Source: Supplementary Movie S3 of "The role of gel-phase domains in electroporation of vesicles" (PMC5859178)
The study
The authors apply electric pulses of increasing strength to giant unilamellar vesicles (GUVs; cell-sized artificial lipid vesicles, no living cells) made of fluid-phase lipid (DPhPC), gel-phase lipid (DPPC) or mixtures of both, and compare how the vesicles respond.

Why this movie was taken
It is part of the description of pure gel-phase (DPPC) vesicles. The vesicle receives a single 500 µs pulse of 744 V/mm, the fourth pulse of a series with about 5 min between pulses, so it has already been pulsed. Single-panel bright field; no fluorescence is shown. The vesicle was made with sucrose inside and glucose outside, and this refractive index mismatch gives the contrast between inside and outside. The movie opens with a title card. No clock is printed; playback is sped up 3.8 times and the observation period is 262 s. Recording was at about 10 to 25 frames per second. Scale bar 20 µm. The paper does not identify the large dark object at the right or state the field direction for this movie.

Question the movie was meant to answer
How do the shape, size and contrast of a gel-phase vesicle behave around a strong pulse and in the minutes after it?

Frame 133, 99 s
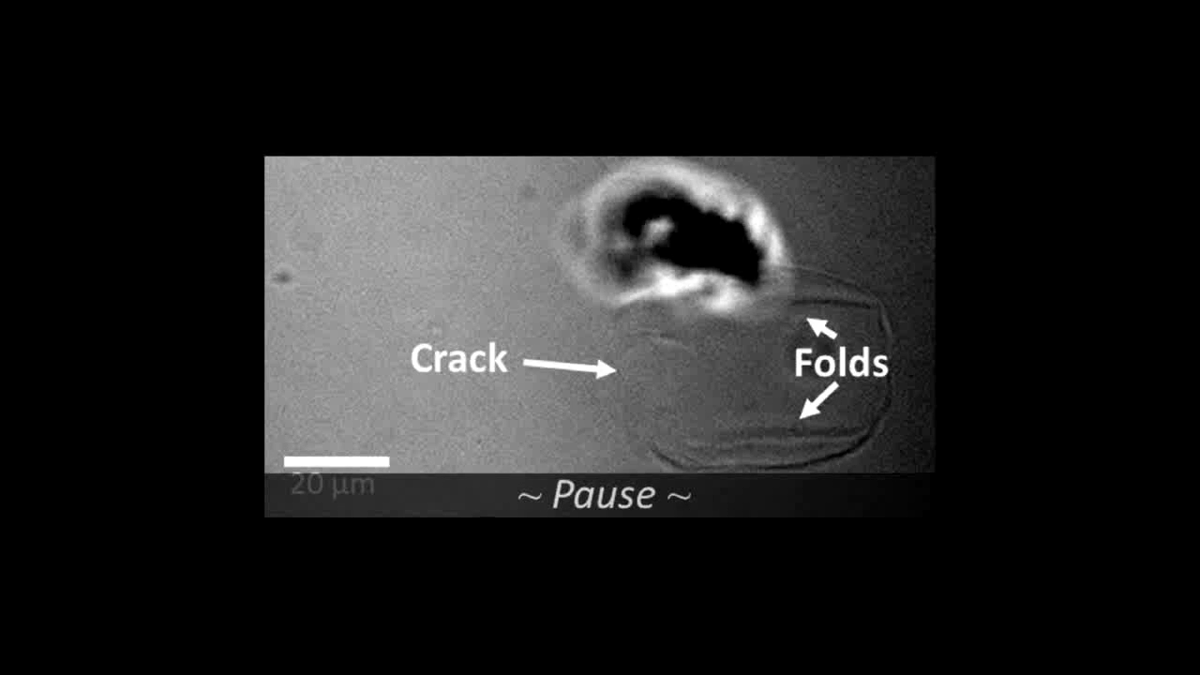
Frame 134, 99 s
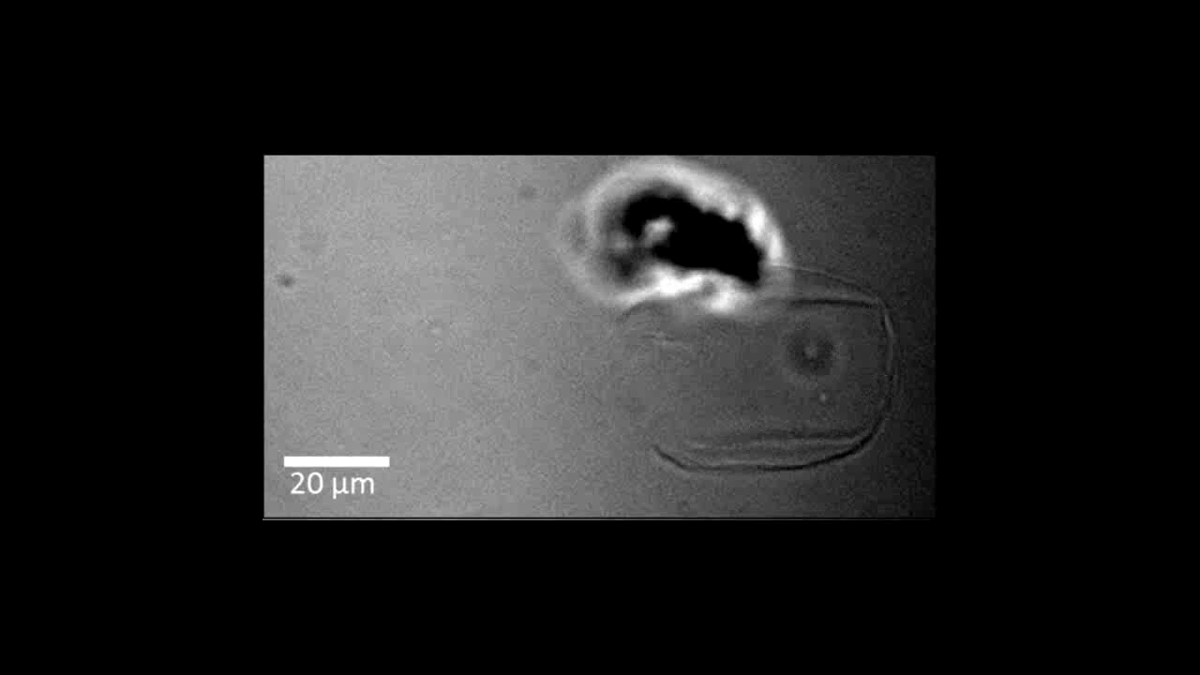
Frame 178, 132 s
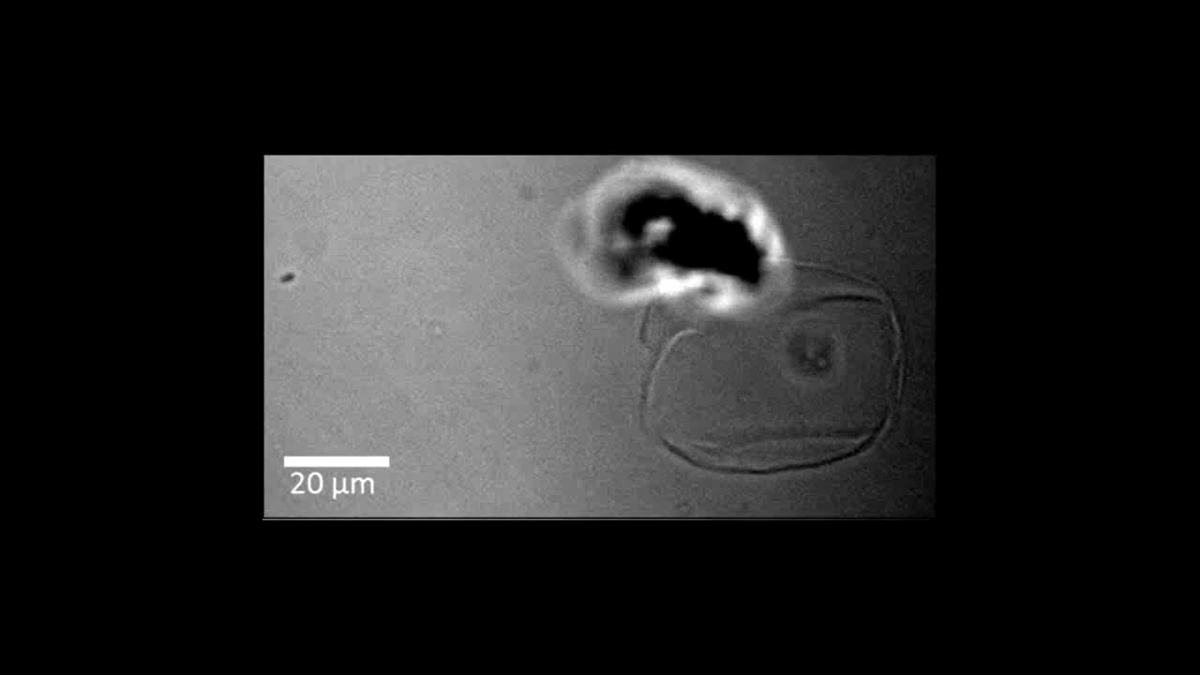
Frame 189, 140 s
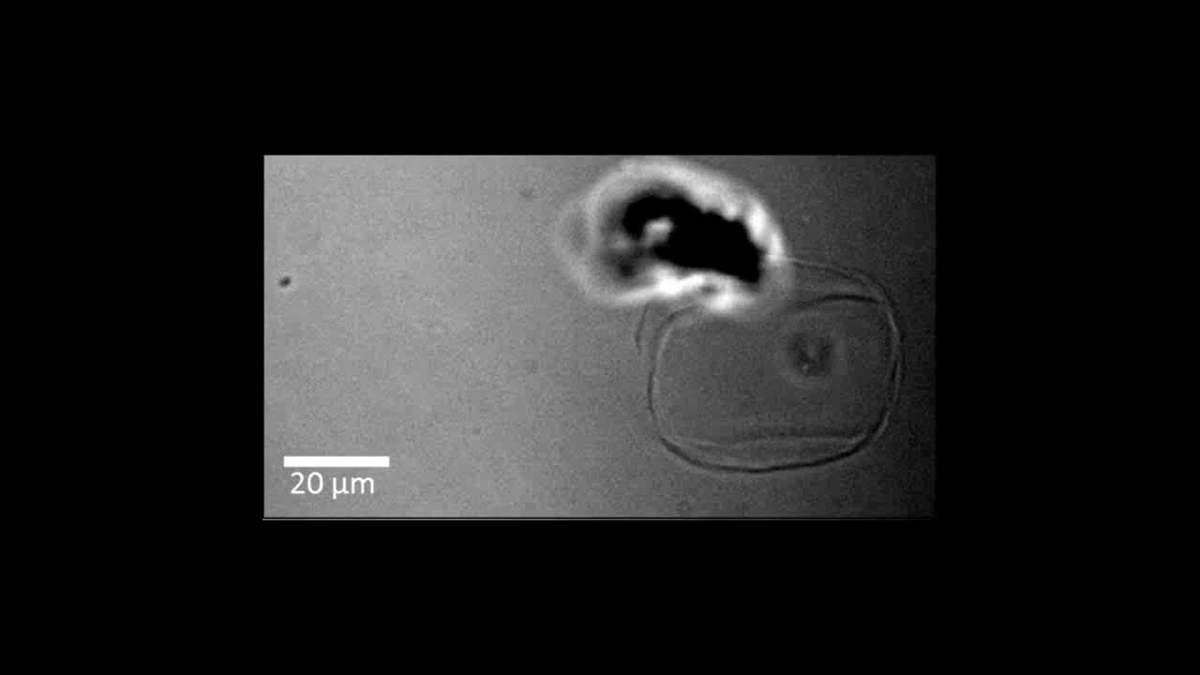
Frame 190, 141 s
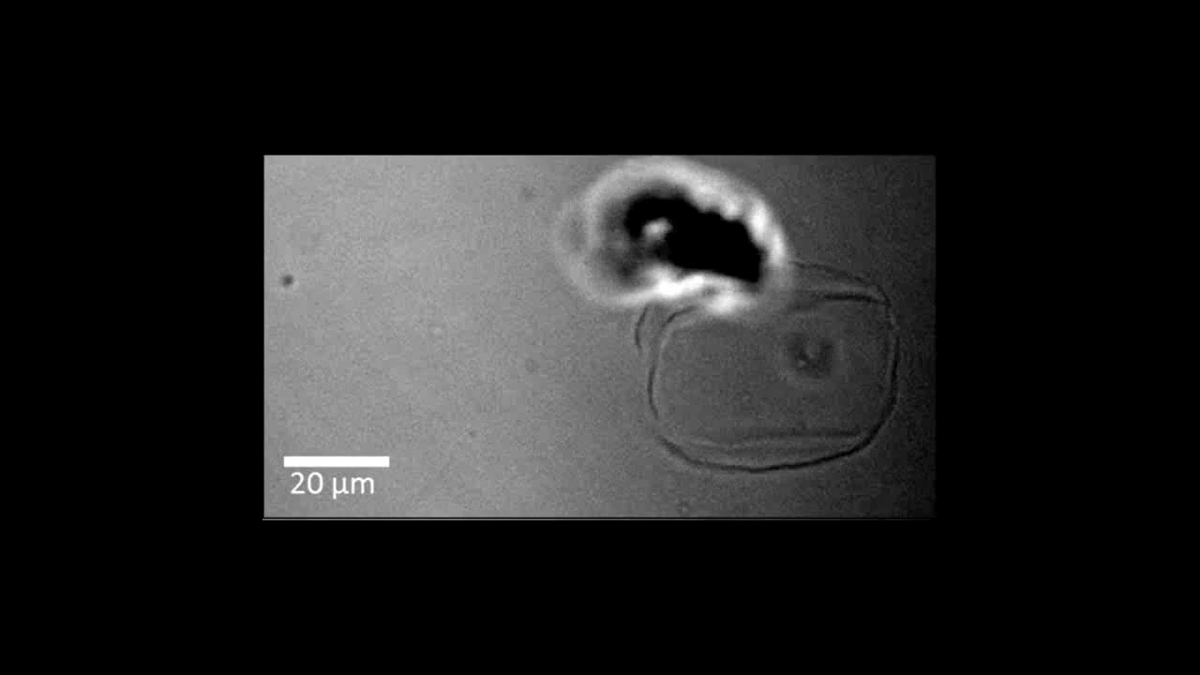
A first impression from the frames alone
A micrometre-scale gap in a gel shell fills in over tens of seconds, and the outline switches to an inner line. Seen: when the pause ends, about 25 µm of rim is missing at the anode-facing end. A faint rim spans most of the gap within about 10 s and strengthens over tens of seconds while the dense object stays equally sharp. The outline first runs into a short segment near the dense object, then a brighter line inside that segment takes over and the segment is left outside. Established: pores in fluid bilayers close in tens of milliseconds, whereas gel DPPC can barely flow. Inference: the lips of the crack may slide back and overlap without fusing, which would make the vesicle look closed while it still leaks between the sheets. The alternative is tilted membrane turning back into profile.

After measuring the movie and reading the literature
Erased vesicle edge slowly returns after strong pulse
After a strong electric pulse, about 20 µm of the outline of one stiff lipid vesicle disappears and redraws itself over about 40 s, but because height and focus alone can erase and restore such an outline, the movie cannot show that a hole closed, let alone that its edges slid over each other.

A gel-phase lipid vesicle behaves like a stiff shell. In this movie (one vesicle, one pulse) a 744 V/mm pulse leaves it squared off and creased, and the authors label the anode-facing end 'Crack'. I asked whether that end fills in, and whether that means a hole closed. The decisive tests, labelled z-stacks and dye entry, do not exist here, so the cause is untested.

The observation is real. The left rim has curvature 1.2-1.5 before the pulse; just after, across 46 degrees (about 21 µm), it is 0.09-0.13, near noise, while the neighbouring lower rim remains at 0.62. It is detectable again after 5-8 s, stays faint for about 25 s and rises steeply near frames 175-182, apart from a weak joint at 200-206 degrees. The pause is a still and does not distort this. The outline does pass to an inner line, leaving a segment outside, but a short part of that line exists from frame 134 and extends smoothly.

The interpretation is not secured. Steady sharpness of the dense object (44.0-44.5) shows only that nobody refocused; the vesicle can still tilt or rise. When the operator did refocus, the outer segment faded and flipped contrast, and part of the intact left rim fell to 0.19 and returned to 1.42. In Movie S2, the only other pure gel movie, the cathode rim appears with reversed contrast after the pulse, fades to an apparent gap, then returns with normal contrast by frame 86, within about 4-5 s. That gap is a contrast null, not a hole. In S3 the cathode rim is also reversed until refocus, so the shell is not level.

My inference, about 60%, is that a tilted, creased shell returns to profile. Against it: the S3 gap is much wider than the arc the S3 focus control erased, shows no clear reversal of its own, lasts about ten times longer than in S2, and ends abruptly below. A real narrowing crack, about 35%, stays live; overlapping unfused lips, about 10%, lie within that. The other end of the upper fold shows the same double line. Interior contrast was too confounded to test leakage.

The source paper already reports cracks, folds and slow relaxation over about 170 s, contrasted with Knorr's irreversible cracks. Figures 2F and S1B show only later or different vesicles. What remains undescribed is a detail of one relaxation; searches found nothing closer.

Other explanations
(A) A real anode-side crack whose opening narrows as the shell relaxes, whatever its edges do: about 35% in total. For: faces the electrode, abrupt rim end, authors' label, cracks reported earlier in gel vesicles, weak joint at 200-206 deg persisting at 186-188. Against: no membrane label, no face-on view of an opening; an S2 gap of similar look is a contrast null. (B) Subset of A: lips overlap without fusing, about 10%. For: two convergent tracks and a flap left outside the inner line. Against: the inner line already exists at frame 134, and the fold at the other end gives the same double line. Leakage after closure cannot be read: inside/outside brightness at the left rim is 0.977 +/- 0.004 before, 0.985 +/- 0.002 at 134-140, 0.980 +/- 0.006 at 141-150, 0.984 +/- 0.003 at 177-189, 0.988 +/- 0.003 at 226-250, confounded by shading and refocusing. (C) Local loss of sucrose contrast: about 3%; the lower rim stays dark and the left rim recovers. (D) Compression or fade artefact: about 2%; could blur frames 60 and 134-135 but cannot give smooth tracks over 50 frames.

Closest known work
PMC5859178 (opened) is the nearest: same vesicle, crack, folds and slow relaxation reported. What is left as new is only the time course of the outline's return and the pre-existing inner line, in one vesicle. Knorr et al. (its ref 19, not opened; known only through the source's description): irreversible cracks in gel-phase GUVs, where the source reports slow relaxation. PMC8188222 (opened, keyword search only, no match for gel phase or cracks): abstract concerns pore closure, collapse and long-living submicroscopic pores in charged GUVs. PMC6544639 (not opened, abstract): actin shell inhibits macropores; not gel lipid. Eight searches found no paper on overlap closure of a gel-shell crack; older non-open work may exist.

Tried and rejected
Interior contrast as a leak test: changes of 0.3-1% are comparable to shading and focus effects. Dense-object sharpness as proof of constant rim focus: rejected; it shows only that nobody refocused. My first S2 measurement (anode rim 88 to 3.9) is withdrawn for frames 75-76, because the tracker reached its step limit while the vesicle jumped about 67 px; a check with a wider search gives 14 and 10. In a check the fits at frames 77-78 are off (they caught the Pulse label) and are not used. Final vesicle at frames 275-352 as a test for a retained flap: folds on several sides, but after a ~1 min cut and large displacement the crack site cannot be matched. S5 pores: cathode-side pore visible, gone by 211-212, binary lipid.

